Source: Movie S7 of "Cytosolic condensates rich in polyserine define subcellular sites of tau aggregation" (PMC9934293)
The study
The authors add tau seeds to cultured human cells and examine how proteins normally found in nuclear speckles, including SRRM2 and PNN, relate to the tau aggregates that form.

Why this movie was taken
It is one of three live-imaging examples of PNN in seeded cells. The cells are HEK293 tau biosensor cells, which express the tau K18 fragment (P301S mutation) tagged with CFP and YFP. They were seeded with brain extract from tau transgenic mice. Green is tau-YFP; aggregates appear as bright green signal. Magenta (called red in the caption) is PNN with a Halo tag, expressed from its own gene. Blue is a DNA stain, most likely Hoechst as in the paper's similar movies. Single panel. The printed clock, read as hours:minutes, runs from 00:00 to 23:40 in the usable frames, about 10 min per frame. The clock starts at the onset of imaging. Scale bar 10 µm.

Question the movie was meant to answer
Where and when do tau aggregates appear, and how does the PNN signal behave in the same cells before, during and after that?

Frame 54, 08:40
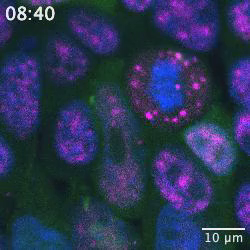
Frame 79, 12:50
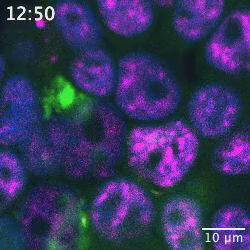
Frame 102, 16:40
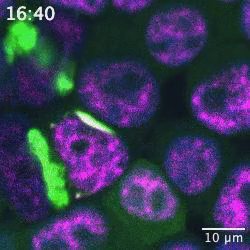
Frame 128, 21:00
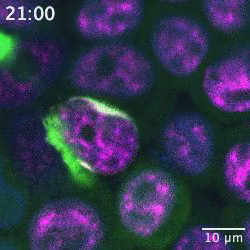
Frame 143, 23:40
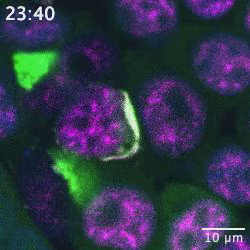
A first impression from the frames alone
One tau-bearing mitotic PNN focus outlives its tau-free siblings and becomes a lasting perinuclear shell. Seen: at 08:40 one paler focus carries tau-YFP and nearly all others do not. By 09:10 the tau-free foci lie outside the re-forming nucleus, and they are gone by about 10:30. The double-positive deposit persists for about 15 h and grows. Established: mitotic interchromatin granules normally dissolve as speckle proteins return to the nucleus. Inference: tau converts a transient PNN assembly into one that mitotic exit cannot take apart. The tau-free foci in the same cytoplasm act as an internal control. Only one cell shows this.

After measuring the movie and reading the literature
One tau-bearing granule lasts; cause not shown
In one dividing human cell, the single PNN granule that carries tau lasts about 15 hours while its tau-free neighbours vanish, but a faint tau speck was probably beside that cell's nucleus before division, and some tau-free granules of a related protein last for hours too, so the movie does not show that tau is what makes a granule last.

First, what is missing. The inference that tau stops a mitotic granule from dissolving needs many PNN cells in 3D, matched granules with and without tau, and a perturbation. None can be done on this movie: it has one cell, one plane and 10-minute steps. Continuity of the object through mitosis was tested and has gaps.

When a cell enters mitosis, nuclear speckles disperse and proteins such as PNN gather into mitotic interchromatin granules (MIGs), which normally vanish as the nucleus re-forms. In this cell one focus carries tau (z 8-18 in frames 54-57) while nearly all others have none. The tau-free foci are almost all gone by about 10:10-10:30. The double-positive deposit lasts 15 h, with net growth from about 40 to over 330 pixels and dips on the way. It begins as a filament over the nucleus and becomes an edge cap from about 13:20, with a second thin strand opposite. That much is seen.

The cause is not. A faint tau spot lies beside this nucleus from about 05:50. It beats random windows in 6 of 11 pre-mitotic frames and fails in 5, and exceeds pixels at equal distance from the nucleus in 5 of 5 frames tested. It is visible in the rounded cell at 07:40 and, by eye only, at 08:10, then is lost until the granule burst. I put 'tau first' at about 0.55. Some PNN may already have been on that spot.

Tau is also not required for granules to last, at least for SRRM2: 3 of 3 large granules followed, one in S1 and two in S4, persisted tau-free and gained tau later (Fig. 4C). The limits are plain. These were chosen by the authors because they later gained tau; many small S1 granules vanished; and no PNN granule was seen to last without tau. In S6 the tau-free PNN granules vanished in under an hour, which fits both ordinary dissolution and the reader's idea.

The paper prints this cell in Fig. S3B and says PNN remains associated with growing tau, so the main observation is reported. Granules can be made to persist without tau, tau seeds can sit in granules before visible growth, and cytoplasmic tau can precede mitosis and perinuclear rings.

What is left is a caution about one example: a movie captioned as tau nucleating from a PNN granule may contain tau before any granule. One cell cannot decide it.

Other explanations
These are not all mutually exclusive.
1. First reader's: tau turns a transient granule into one that mitotic exit cannot dismantle. For: 1 of 1 cell, tau-positive focus lasts and tau-free foci go; tau-free PNN granules also go in S6. Against: tau probably present earlier; 3 of 3 large SRRM2 granules lasted before tau. Untested causally. About 0.15.
2. Authors': tau starts on a MIG. For: bright tau appears with granules at 08:40-09:00; early spot fails in 5 of 11 frames and is lost at 49-50 and 52. Against: spot from about 05:50. About 0.3; it survives if the early spot is a separate object.
3. Size or abnormal mitosis decides persistence. For: the S1 and S4 lasting granules are large; this cell re-forms one large lobed nucleus in the plane. Not measured here. About 0.25 as a contributor.
4. Early spot is a PNN-positive cytoplasmic speckle with tau, or a neighbour's process. For: red excess at 45 and 47; a tau-bearing neighbour adjoins. About 0.2.
5. Bleed-through or noise. Late focus below 0.03: equally bright PNN foci have tau z below 3. Early spot about 0.15: nuclear noise reaches z 8.5-8.8, but the spot lies in smooth cytoplasm.

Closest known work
Nearest, PMC9934293 (source, opened): same cell in Fig. S3B, tau growing at a PNN MIG and remaining associated. Left as new: only the possible tau spot before mitosis (1 cell, uncertain).
PMC12926022 (opened, passages): labelled tau seeds localise in PNN and SRRM2 MIGs and CSs, then aggregates grow there. Same pairing, and seeds invisible in YFP could be in granules first. Differs: nothing on granule lifetime in passages read.
PMC8437436 (opened, passages): MIGs normally disappear in late telophase; abscission-checkpoint activity turns them into larger bodies, and DYRK3 or CLK1 inhibition was used to let them persist. Same: persistence without tau. Differs: no tau.
PMC12934672 (opened, passages): cytoplasmic aggregates, then perinuclear rings, then nuclear aggregates; in about 20% of cells with nuclear aggregates a cytoplasmic aggregate precedes mitosis. Same: tau before mitosis, perinuclear tau. Differs: PNN on the deposit not followed in passages read.
PMC8243890 (abstract in search only, not opened): SRRM2 in cytoplasmic lesions in tauopathy.

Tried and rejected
Bleed-through: equally bright tau-free PNN foci show no green. Duplicates: only 2-3 and 143-144. Foci counts after frame 61 pick up nuclear speckles and neighbours, so disappearance was judged by eye. The automatic window centre drifts (at 47 the spot falls outside its own window; from about 56 it sits on neighbours), so relative positions were not used. The early track was chosen by eye and then measured, which favours it. PNN on the early spot could not be settled. S11's tau-free focus (05:00 to about 11:15) is an overexpressed fragment and only supporting. S1 automatic track used to frame 160 only; it was lost at some frames. No tool calls remained for a further test at the final check.

